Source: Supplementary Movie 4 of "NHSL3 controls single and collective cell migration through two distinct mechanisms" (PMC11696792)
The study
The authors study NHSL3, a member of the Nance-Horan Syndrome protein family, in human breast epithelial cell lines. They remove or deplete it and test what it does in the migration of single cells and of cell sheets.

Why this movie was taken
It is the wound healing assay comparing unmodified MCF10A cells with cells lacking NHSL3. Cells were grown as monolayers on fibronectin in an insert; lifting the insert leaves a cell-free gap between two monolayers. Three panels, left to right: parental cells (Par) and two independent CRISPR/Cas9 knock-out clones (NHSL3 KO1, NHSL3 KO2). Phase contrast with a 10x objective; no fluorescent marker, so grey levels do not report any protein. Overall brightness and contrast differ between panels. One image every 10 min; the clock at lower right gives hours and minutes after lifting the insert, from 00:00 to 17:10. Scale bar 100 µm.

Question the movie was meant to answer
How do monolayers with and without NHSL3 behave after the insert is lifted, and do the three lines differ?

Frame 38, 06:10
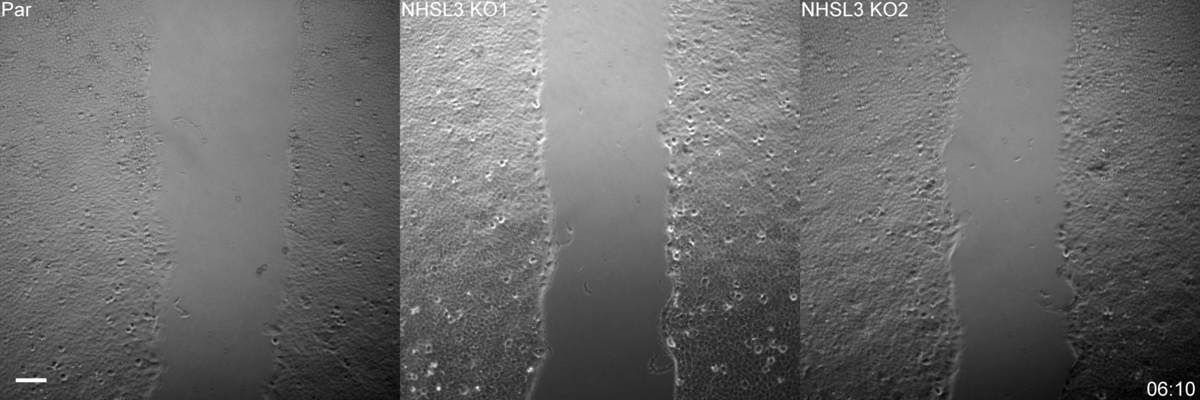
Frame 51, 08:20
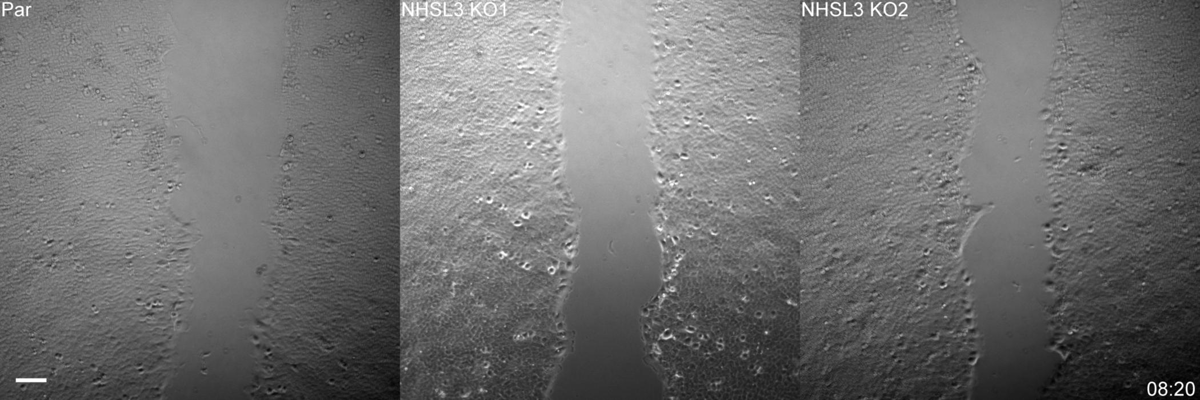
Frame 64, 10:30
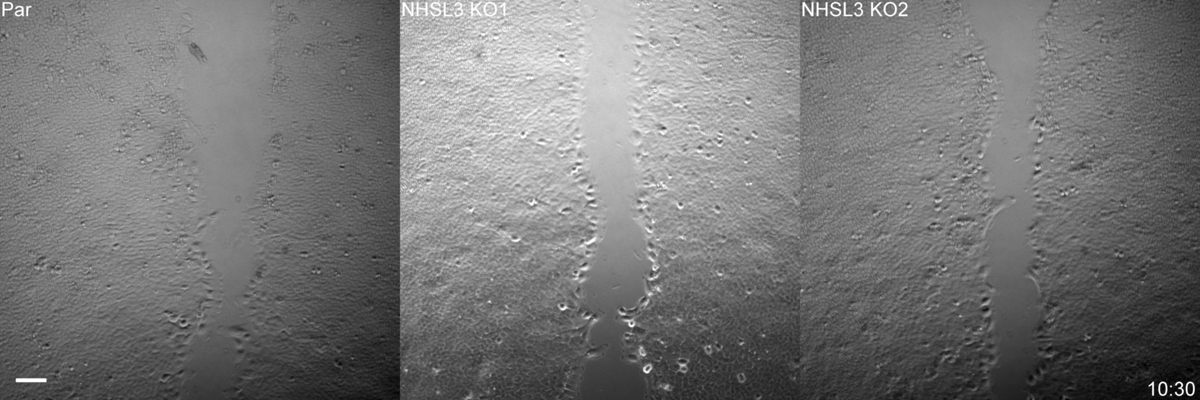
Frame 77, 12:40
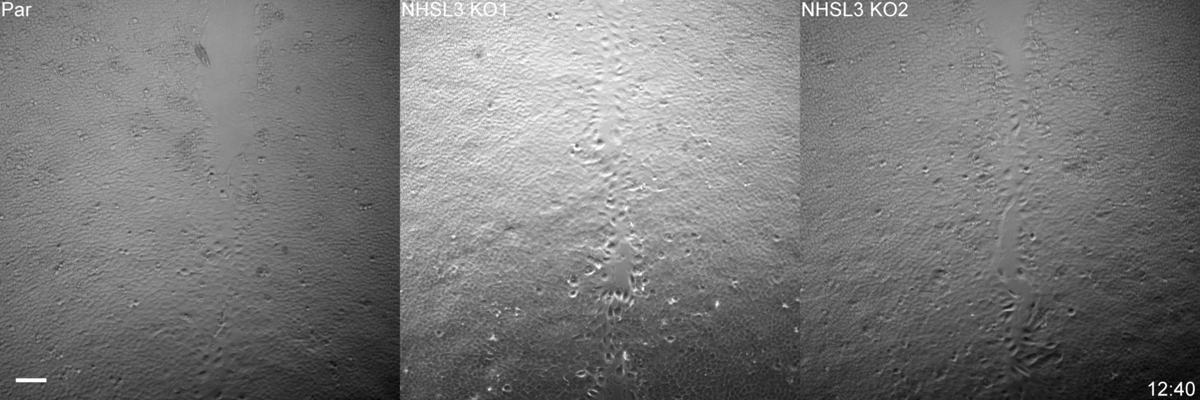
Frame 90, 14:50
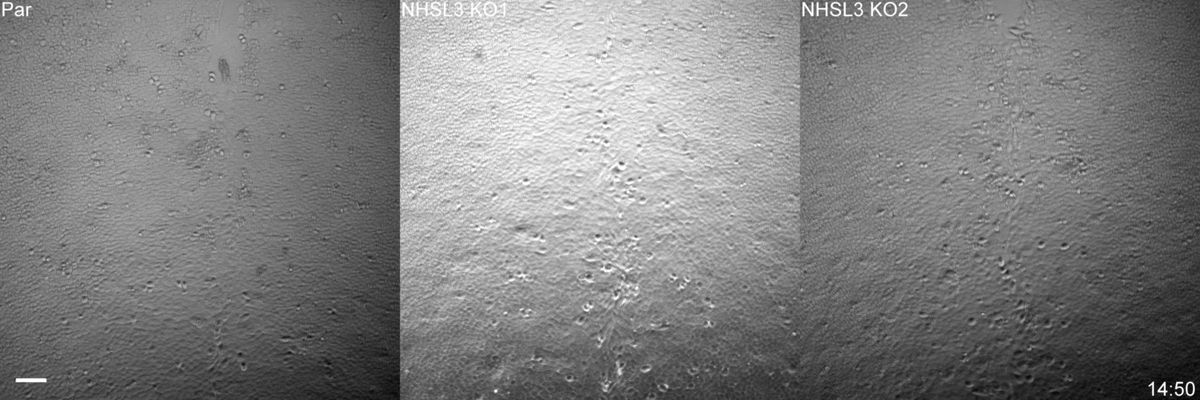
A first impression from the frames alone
Border advance and follower motion appear uncoupled in KO2: fastest early fronts, shallowest mobile zone. KO2 borders led until about 06:00, yet earlier notes estimated that motion faded most steeply behind them. Cells beyond about 250 µm hardly moved at 06:10, and inflow to the seam stayed weakest (about 20 versus 25-30 µm from 14:50 to 17:00). A fast border should, if anything, recruit deeper rows. Inference: without NHSL3, followers may respond less to leaders through weaker force transmission, polarity alignment or cryptic lamellipodia. KO1 does not clearly show this, so clonal difference or local density is a real alternative.

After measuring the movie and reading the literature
Without NHSL3, follower cells lag behind wound edge
In one filmed wound of a cell line lacking NHSL3 (clone KO2), cells a few hundred micrometres behind the border barely followed it at first in both facing sheets, as the source paper already reports; the clone's faster border appeared in only one of the two sheets.

When the insert is lifted, border cells of an epithelial sheet move off and rows behind are drawn in. The first reader thought the NHSL3 knock-out clone KO2 had the fastest early border but the shallowest mobile zone.

The border half weakens on inspection. Pooled, the KO2 gap lost 154 µm by 06:10 against 112 in parental and 107 in KO1. By sheet, the left borders advanced alike (about 84, 72 and 87 µm for parental, KO1 and KO2); only the right KO2 sheet led (27, 35, 67). So the lead is 1 of 2 sheets. A knock-out field in Movie 5 showed no lead, and the paper's closure times are not shorter.

The depth half holds for KO2 in 2 of 2 sheets. Between about four and six hours, speed 250-350 µm back was 0.07 of border-row speed in both sheets, against 0.29 and 0.15 in parental. The left sheets are the cleanest test: borders moved equally (24.8 and 24.6 µm/h), while distant cells moved at 1.5 and 5.5 µm/h. Late inflow to the seam was also lowest in both KO2 sheets. The method recovers synthetic gradients equally in all panels. By frames 52-64 the right sheets barely differ (0.31 and 0.33).

KO1 is unresolved here. Pooled, it lies between the other two, but before drift correction only 1 of 2 sheets is shallower than parental, and two drift estimates disagree. The reader's caution about KO1 was fair.

The paper already makes the follower defect its main result on collective migration. Figure 1f plots speed against distance from the edge in both clones over 12 fields per line, and the Discussion proposes failed signal transmission from the edge, close to the reader's inference. Isoform i2 restores follower speed; without its MENA/VASP site it does not. Rescue of direction is less consistent: absent in Supplementary Figure 3c, present in 6b.

Seen here: in one KO2 wound, slow followers behind a normally advancing border. Supported by the paper: NHSL3 loss as the cause. Untested: which step fails, whether force transmission, polarity or cryptic lamellipodia; that needs stress maps and mosaic sheets. Cell density could not be measured. The nearest paper is the source itself, and nothing established is left as new, so I score it low.

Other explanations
1. KO2's early border lead is sheet or field variation (about 0.9 for this part). For: 1 of 2 KO2 sheets leads; KO1 does not lead (107 v 112 µm); the Movie 5 KO border gains 122 v 160 µm by 06:00; paper closure times are not shorter. Against: right KO2 sheet 67 v 27 µm.
2. Cell density sets depth (about 0.1). For: density could not be measured; texture period 19 v 22-24 µm at frame 38, confounded by contrast. Against: equal plating number, i2 rescue. A density-matched test cannot be run.
3. Late start of a normal wave (about 0.15 KO2, 0.3 KO1 in this movie). For: ratios converge by frames 52-64, right sheets 0.33 v 0.31; KO1 seam inflow equals Par. Against: KO2 differs at matched gap width and at the seam; Movie 5 KO is still shallow at 15:30.
4. Drift or PIV artefact. For KO2 below 0.03: same result raw and corrected in 2 of 2 sheets, synthetic test passed. For KO1 in this movie it cannot be excluded: two drift estimates disagree.
5. Clonal or off-target effect (below 0.05 for slow followers as such; about 0.5 for KO2 being more severe than KO1). Against: two clones in Fig. 1f and i2 rescue.

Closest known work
Nearest: PMC11696792 (opened), the source paper: same clones, movie, measurement and reading. Left as new: nothing established; only a border lead in one KO2 sheet. PMC12884785 (opened, by keyword): same MCF10A assay; PKN2 KO lowers and MOB4 KO raises collective migration; parental followers recruited to about 500 µm; different genes. Abstract openings only, not opened: PMC12377714 (front-to-rear Ras-Rab5-Rac1), PMC11023636 (PIEZO1 in leader formation), PMC8478917 (NHSL1, a paralogue, inhibiting migration).

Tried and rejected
Rejected: that both KO2 sheets lead (an error in my first draft; 1 of 2). Withdrawn: that this movie clearly shows the shallow zone in KO1; the pooled ratio does, the sheets disagree before drift correction. Density from texture was abandoned: peak period ranged from 16 to 71 µm with contrast and focus, and cells could not be counted. Gap debris as a drift reference disagreed with the far field, so neither settles KO1. Frames 1-25 are too slow for stable ratios. Movie 5 decoded speeds are magnitudes with a noise floor, used only to compare its two panels.

